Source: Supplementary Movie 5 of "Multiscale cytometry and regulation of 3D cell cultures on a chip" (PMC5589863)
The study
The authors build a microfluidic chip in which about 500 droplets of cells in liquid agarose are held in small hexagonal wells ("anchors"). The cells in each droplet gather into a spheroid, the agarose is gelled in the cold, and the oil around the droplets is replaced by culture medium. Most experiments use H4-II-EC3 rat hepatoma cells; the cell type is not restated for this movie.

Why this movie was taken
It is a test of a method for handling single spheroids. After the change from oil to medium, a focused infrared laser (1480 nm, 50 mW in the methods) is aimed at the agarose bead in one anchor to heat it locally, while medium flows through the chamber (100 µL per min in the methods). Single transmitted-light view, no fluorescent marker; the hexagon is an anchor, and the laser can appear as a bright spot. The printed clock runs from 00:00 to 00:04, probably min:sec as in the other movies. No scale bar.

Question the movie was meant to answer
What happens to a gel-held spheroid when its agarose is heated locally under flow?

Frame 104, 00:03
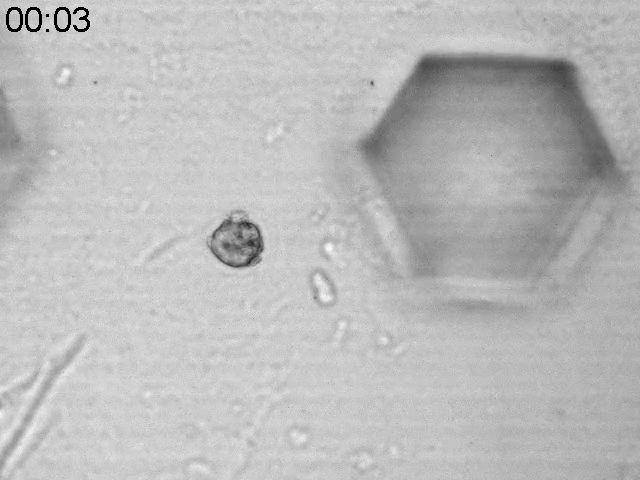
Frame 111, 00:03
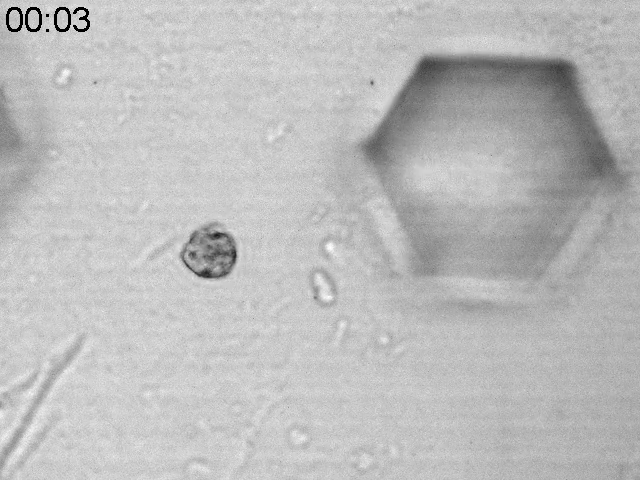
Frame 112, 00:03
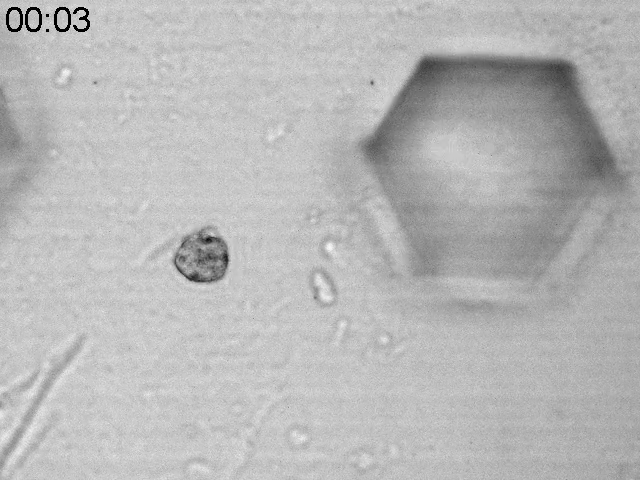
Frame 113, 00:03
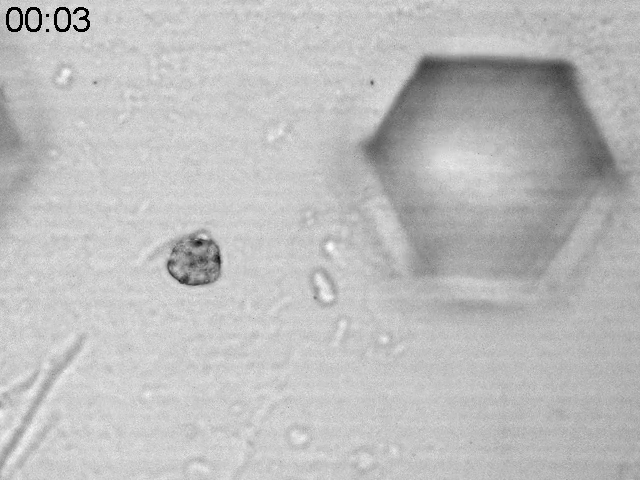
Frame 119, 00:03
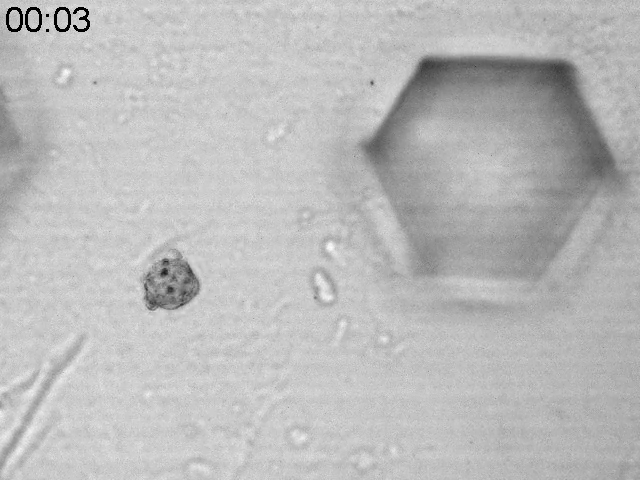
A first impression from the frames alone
The left-behind fragment moves only during the window when the patch is lit and the spheroid is nearby, then stops. Seen: the fragment is nearly still in frames 103-107, when no bright patch is visible. It drifts outward between about 111 and 123, when the patch is back, and holds its place from 127 to 144, after the spheroid has gone and the patch has gone out. Steady chamber flow alone should not switch its motion on and off like this. Inference: either heating softens or stirs residual gel that holds the fragment, or an invisible thread of agarose, DNA or matrix joins it to the spheroid and pulls it until the spheroid leaps away between 124 and 127. A break in such a thread could also explain that leap. Plain stick-slip on the chamber surface remains the dull alternative. The laser going out and the spheroid leaving nearly coincide, so this movie cannot separate them well.

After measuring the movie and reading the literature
Shed cell debris hops twice, then stays put
One piece of debris shed by one laser-freed spheroid turned and shifted about one body length in two short hops and then stayed put; it may simply be catching on the floor under flow, but a part played by laser heat could not be tested.

What could not be tested comes first. To show that heat moves the fragment, the laser must be switched several times with the fragment in view; here it comes on once. To show that flow moves it, a free tracer is needed; there is none. The result is one fragment, from one spheroid, in one movie.

When the laser frees the spheroid, small rounded bodies come off it. A doublet trails it at frames 96-100 in a short stretched chain; the chain parts at 100-101 and the doublet stays behind.

The first reader saw it still at 103-107, moving at 111-123, and still again from 127. Tracking confirms this in outline but finds two hops, at 112-115 and 120-123, with a standstill between. The journey is about 22 px. The doublet turns by about 40 deg at the first hop and only slightly, with more noise, at the second. This suits debris that sticks and rolls or pivots, but surface contact is inferred.

The patch is off at 99-109, on from 110, fading from 124 and off from 131. Both hops are lit, and large steps occur in 8 of 20 lit frames against 1 of 19 dark ones. Yet two random hops would both be lit 26% of the time, the fragment pauses for four lit frames, and it stops before the patch goes out. A second fragment by the wall, which I had taken as evidence against heating, shifts about 3 px with the patch and then creeps on after it is off. It cannot serve as a clean control. The shift may be bending of light by warm liquid, gel movement or transport. I have therefore raised the chance of a heating contribution to about 28%.

The spheroid is a weak predictor: r = 0.51 up to 122 (p = 0.16), none when 123-125 is included. A thread would have to be slack or stretch freely, since the gap grows from 74 to 115 px, and later from 184 to 235 px, with the fragment still. None is visible, though a thin one might be missed. The leap does not need a snapped thread: a separate small cell speeds up too (by eye).

The paper passages read describe only melting and removal by flow. Fig. 6b is this movie rotated, and its times do not map evenly onto frames. The nearest paper opened reports halting, rolling cells under flow.

Conclusion: a real, small event. Sticking debris is the likeliest reading (about 52%), heat is untested, a thread is unlikely.

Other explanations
1. Heat from the laser helps to free or push the fragment (about 28%). For: the counts above. Fragment 2, by the wall, also sits about 3 px further out when dark (104-109) than when lit (97-98, 113-118), in 3 of 3 templates, and moves out again as the patch fades. This may be bending of light, gel movement or real transport; static features shift less, about 1.3 px at most. Against: lit standstill at 116-119; stop at 123 while lit; fragment 2 goes on moving out by about 2-3 px from 131-134 to 140-144 with the patch off.
2. Uneven flow or uneven/missing frames (about 12% alone). For: partial speed agreement up to 122; spheroid speed rises at 109 before the patch returns and falls at 116-118 while lit; the leap after 125; Fig. 6b times do not map evenly onto frames. Against: the surge at 124-125 leaves the fragment still, so sticking is needed too.
3. Invisible thread to the spheroid (about 5%). For: the piece came off as a stretched chain at 99-100. Against: separation grows 74 to 115 px (103-111), 139 to 153 px (116-119) and 184 to 235 px (123-125) with the fragment still, so a thread would have to be slack or stretch freely; the axis turns away from the pull direction of 20-28 deg; no thread in averaged images, which could miss a thin one. A separate small cell ahead of the spheroid speeds up with it at 124-125 (by eye), so the leap does not need a snapped thread.
4. Tracking or optical artefact (about 3%). The 22 px travel far exceeds the optical shift.

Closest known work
PMC5349612 (opened by search terms), the nearest: HL-60 cells roll passively under shear with uneven dwell times from patchy adhesion. Same: turning together with halting travel. Differs: selectin surface, many turns, whole single cells. Left as new: only the setting, a fragment shed in laser release from agarose, n = 1.
PMC7231304 (opened by search terms): unsteady syringe-pump flow. Same: a possible cause of uneven motion. Differs: no particles or laser.
PMC7644619 (not opened, abstract): beads and Jurkat cells moved by laser-driven thermophoresis and convection. Same: heating moves cells. Differs: carbon-nanotube absorber, no gel.
PMC8289850 (not opened, abstract): laser-heated needle shapes agarose around cells; no debris motion in the abstract.
The searches made returned no paper on fragments left by laser release of spheroids.

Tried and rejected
- My own earlier use of fragment 2 as a control against heating: withdrawn, because it shifts with the patch.
- Background drift: about 1.3 px at most; explains only the jump at 110.
- Repeated frames: none.
- Lagged speed correlation: no lag stands out; the lag-0 value depends on the window.
- Thread search: nothing seen; sensitivity to a thin thread was not measured. The faint line to the right of the fragment in a check runs toward the wall and was not tested.
- Automatic tracking of the small cell ahead of the spheroid failed; its speeds are by eye.
- Two-peak axis finding was noisy at 119 and 122 (149 and 130 deg); a model fit replaced it.
- Fragment 2 template track has one mismatch, frame 111.

